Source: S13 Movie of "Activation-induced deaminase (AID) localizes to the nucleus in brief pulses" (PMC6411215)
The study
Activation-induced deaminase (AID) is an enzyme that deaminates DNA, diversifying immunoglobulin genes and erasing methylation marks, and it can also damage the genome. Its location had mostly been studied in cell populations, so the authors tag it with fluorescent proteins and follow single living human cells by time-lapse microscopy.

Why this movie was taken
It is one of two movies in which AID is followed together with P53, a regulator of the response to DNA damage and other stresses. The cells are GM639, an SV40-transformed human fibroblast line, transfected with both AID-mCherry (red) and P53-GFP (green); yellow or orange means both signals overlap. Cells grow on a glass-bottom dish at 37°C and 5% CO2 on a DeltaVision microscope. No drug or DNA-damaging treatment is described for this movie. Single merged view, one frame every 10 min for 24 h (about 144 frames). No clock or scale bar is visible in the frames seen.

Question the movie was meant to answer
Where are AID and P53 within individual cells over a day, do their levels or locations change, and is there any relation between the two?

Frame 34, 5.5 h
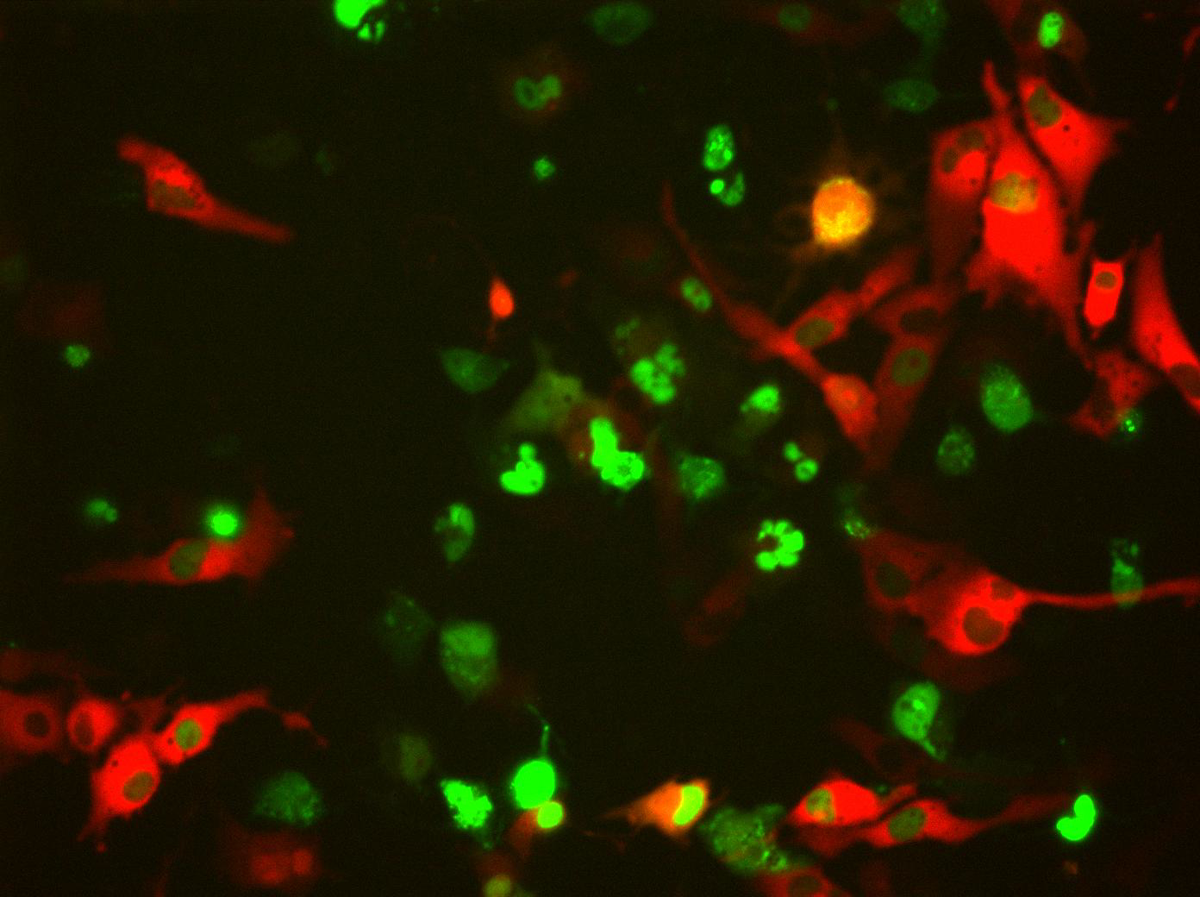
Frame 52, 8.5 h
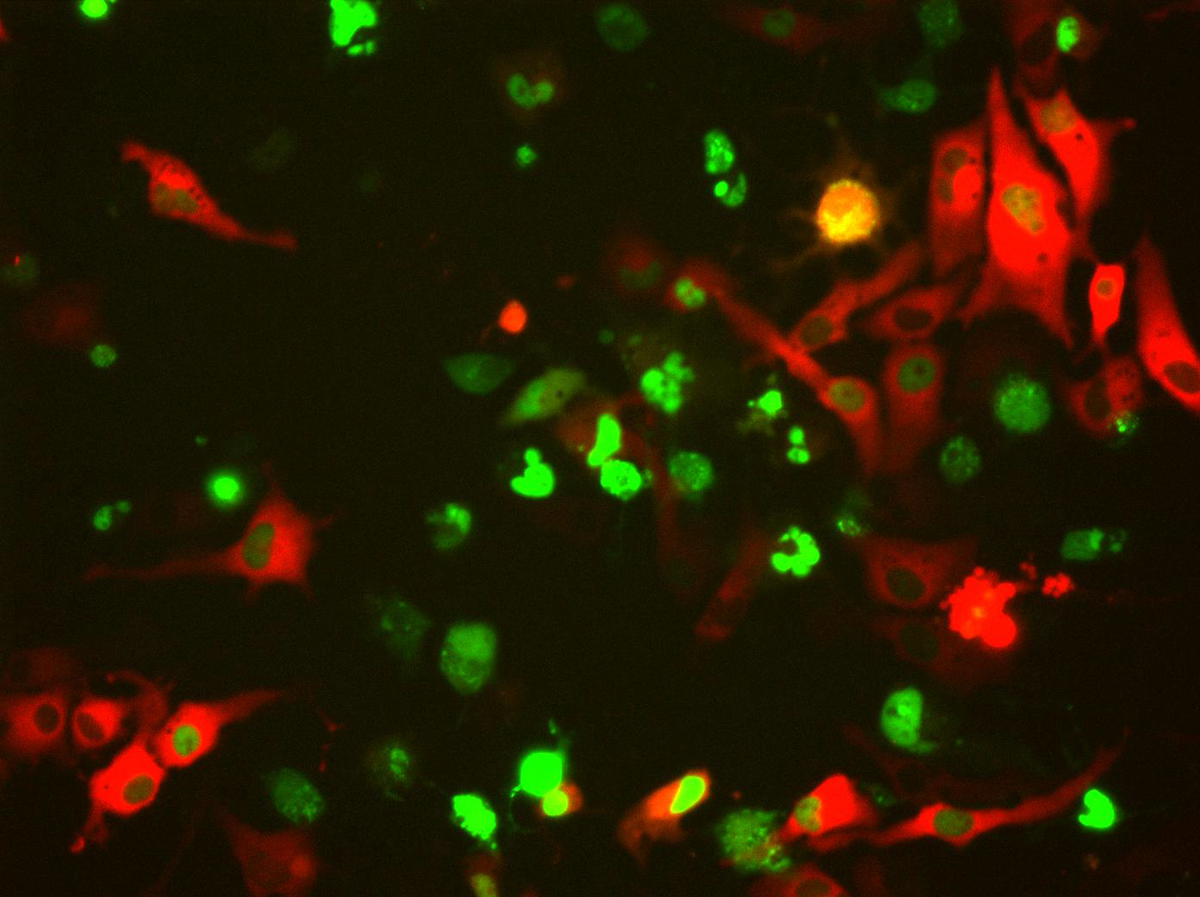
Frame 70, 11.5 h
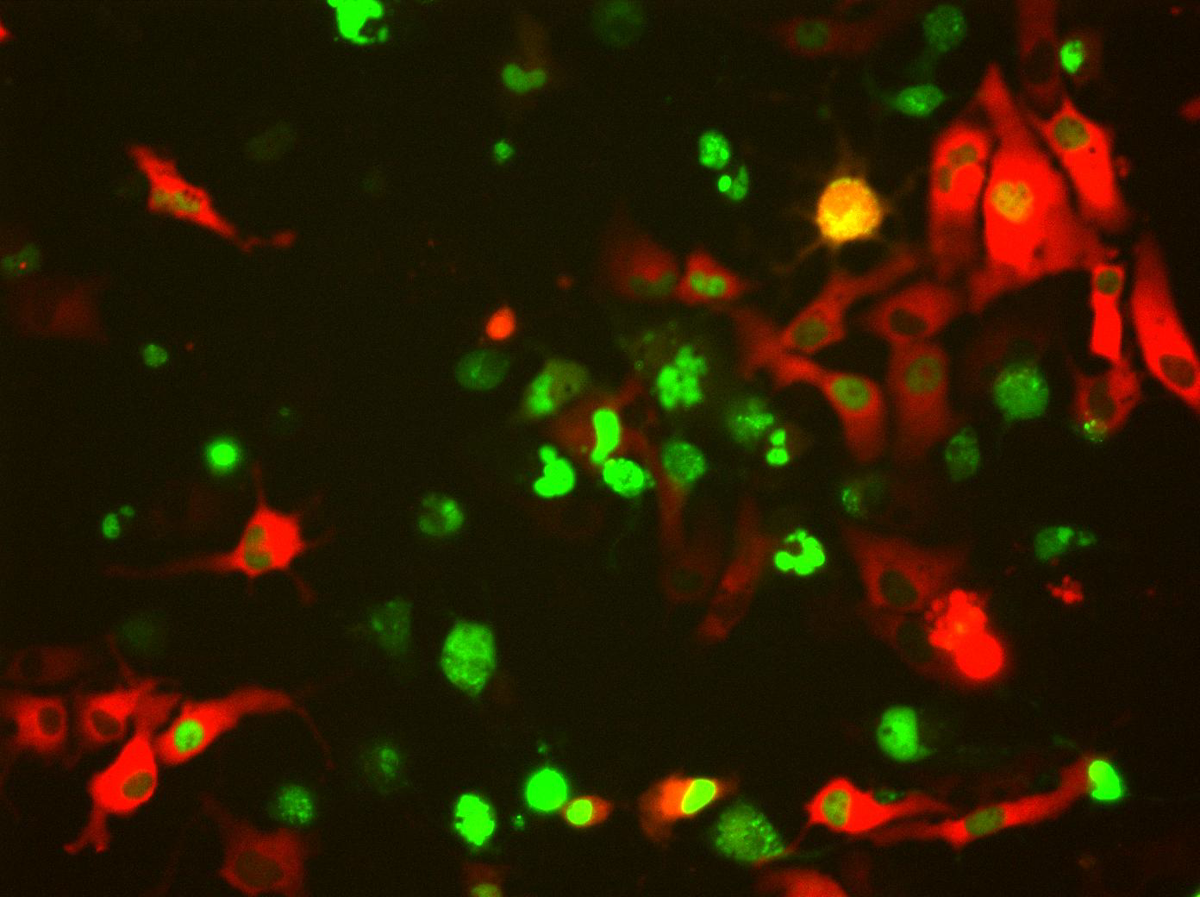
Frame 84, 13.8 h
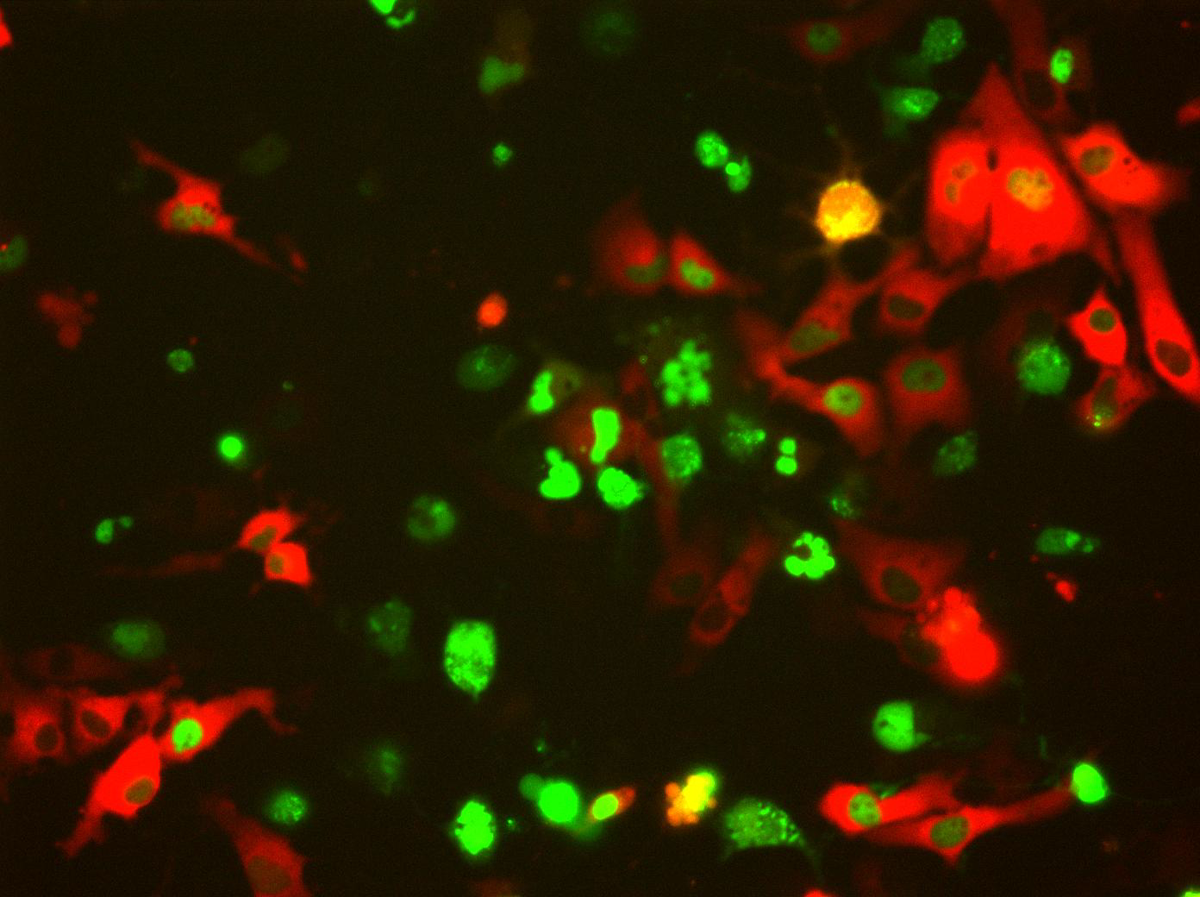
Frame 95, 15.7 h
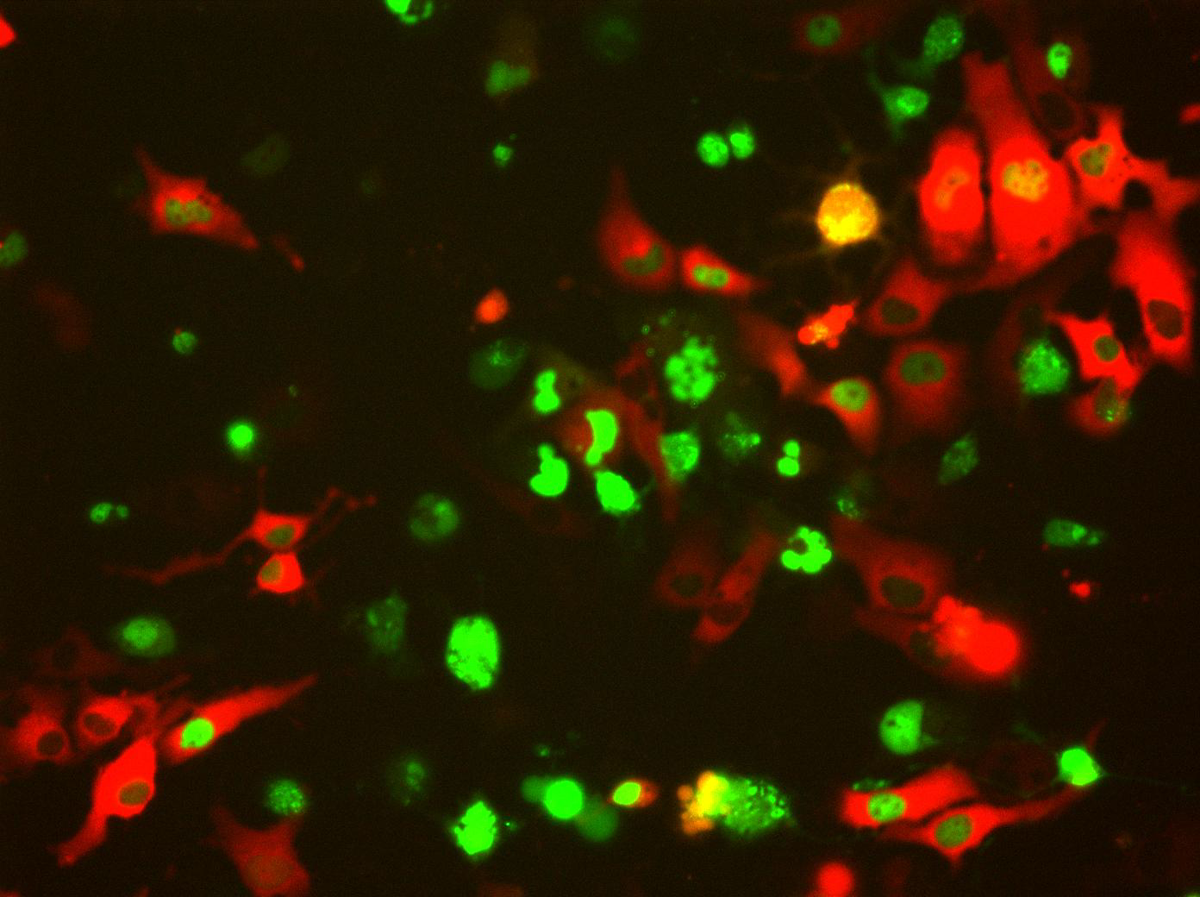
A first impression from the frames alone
AID enters the nucleus in brief pulses while P53 moves the opposite way. Seen: AID-mCherry briefly loses nuclear exclusion without division (clearest at 5.5, 7.5-7.7, 13.3-13.5, 14.8 and 18.0 h). It is excluded again within about 10-30 min. In the clearest cases nuclear P53-GFP falls at once, and in the strongest cytoplasmic P53 rises. Selective AID import would not predict P53 loss. Inference: the barrier opens transiently by envelope rupture and repair, or a transport-wide failure relaxes both gradients together. This matters because a pulse that looks like regulated nuclear entry of a mutator could be a breach that exposes DNA to every cytoplasmic protein.

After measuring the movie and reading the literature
Strong AID nuclear pulses resemble nuclear envelope ruptures
In the strongest pulses in which the DNA-mutating enzyme AID floods a cell's nucleus, P53 leaves the nucleus at the same moment (9 of 21 pulses clearly, in 5 of 6 cells), which fits a brief break in the nuclear envelope better than regulated import of AID, although no rupture marker was imaged.

AID is a DNA mutator normally kept out of the nucleus. The source paper says it enters in regulated-looking pulses and that P53 accumulates in response. The first reader saw P53 leave as AID entered and suggested a torn nuclear envelope.

No decisive test was possible: there is no rupture marker, drug or fast imaging in these files. The direct replicate movie, S12, did not reproduce the P53 fall as a group (14 events, p=0.28). The claim must therefore be limited to the strong pulses of S13 and a few cells elsewhere.

In S13 the observation is real. Nuclear P53 fell clearly in 9 of 21 AID pulses, in 5 of 6 tracked cells. In the largest, at 13.3 h, nuclear P53 dropped from 95 to 63 and cytoplasmic P53 rose from 23 to 31; at 7.5 h a second cell went from 56 to 36. A separate segmentation found a fall in 17 of 19 events against 29% of quiet frames, though most falls were small. The other 12 of 21 pulses showed no clear fall, including some strong AID entries. After the five strongest events P53 took one to three hours to recover, while AID was excluded again within about 30 minutes. Bleed-through would act the other way.

Other nuclear proteins give mixed support. In one S2 cell the nuclear reporter mKO2-CDT1 fell from 47 to 28 and entered the cytoplasm as AID arrived, and fell again at later pulses. In two S10 cells the export-dead AID mutant left as normal AID entered. In one S3 cell mKO2-CDT1 did not fall at all. Pooled automatic calls in these movies showed no marker loss, but were contaminated by errors.

A nuclear bud preceded the pulse in both S3 cells inspected and in the one S13 event inspected closely. Yet another bud in the same S3 cell was not followed by a pulse, and buds in quiet cells were not counted.

Seen, then, is two-way movement of unrelated proteins in the strong pulses. A membrane hole as the cause is inferred; I put it at 75% for those pulses and about 50% for all. Pore-wide transport failure is the main rival.

The paper's Fig 6A contains small unremarked P53 notches, Fig 1B the CDT1 fall, and Fig 5 and S7 Fig the mutant's synchronous loss. Its text reports only a P53 rise, which over a day is real. Rupture, two-way leakage and slow return of large proteins are known. Left as new is only their application to AID pulses, not found in my searches.

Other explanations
1. Transport-wide failure or pore-barrier collapse relaxing both gradients, about 15%. For: opposite cargoes relax together; the S3 bud that did not lead to AID entry weakens the bud argument. Against: one-frame onset, large P53-GFP leaving, buds before 3 inspected pulses. Not excluded at 10-min sampling.
2. AID-selective regulated import or export block, about 5% for the strong pulses, more for the weak ones. For: 12 of 21 events without clear P53 loss; S3 f4 without CDT1 loss. Against: 9 clear P53 losses; CDT1 and F193A losses in S2 and S10.
3. Coordinated separate regulation of P53 or F193A (export or degradation), about 3%. Against: same-frame timing, cytoplasmic gain, three different proteins.
4. Optical artefact, about 2%. For: cell shape changes at some events. Against: P53 stays in cytoplasm after AID normalises; neighbours steady; reversed colours in S2/S10 give the same result.

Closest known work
Nearest opened: PMC10933478 (passages). Same: rupture mixes soluble proteins both ways; proteins with sorting signals return fast, large ones lacking them stay misplaced for hours. Differs: engineered reporters; no AID or P53. Its reference list names Vargas 2012 and De Vos 2011 as earlier reports of transient and repeated ruptures (not opened).
PMC6411215 (source, opened): same pulses and reciprocal F193A loss; no rupture reading; P53 described only as rising.
Abstract or opening only: PMC8657813 and PMC9617480 (rupture repair), PMC8750110 (review); none mentions AID.
Left as new: only the application, that the strong AID pulses show rupture-like two-way leakage, with an immediate P53 fall opposite to the stated response. Searches found no paper saying so; papers citing the source were not checked.

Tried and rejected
Optical explanations were tested and judged unlikely. Automatic event finding on S10, S2 and S3 gave no pooled marker loss: nuclear marker fell in 65% of 37, 59% of 17 and 37% of 102 called events, median change about -0.02, -0.02 and 0.00. Many calls have impossible N/C ratios, pointing to segmentation or rounded-cell errors, but I did not inspect them all, so this pooled result is a failure to confirm, not a dismissal. Loss of mKO2-CDT1 at S3 f4 was looked for and not found. S12 replication of the P53 fall was not significant: fall in 9 of 14 events, cytoplasmic rise in 5 of 14, p=0.28 and 0.27. My earlier count of 3 of 4 repeating movies mixed two criteria and is corrected to 2 of 4.

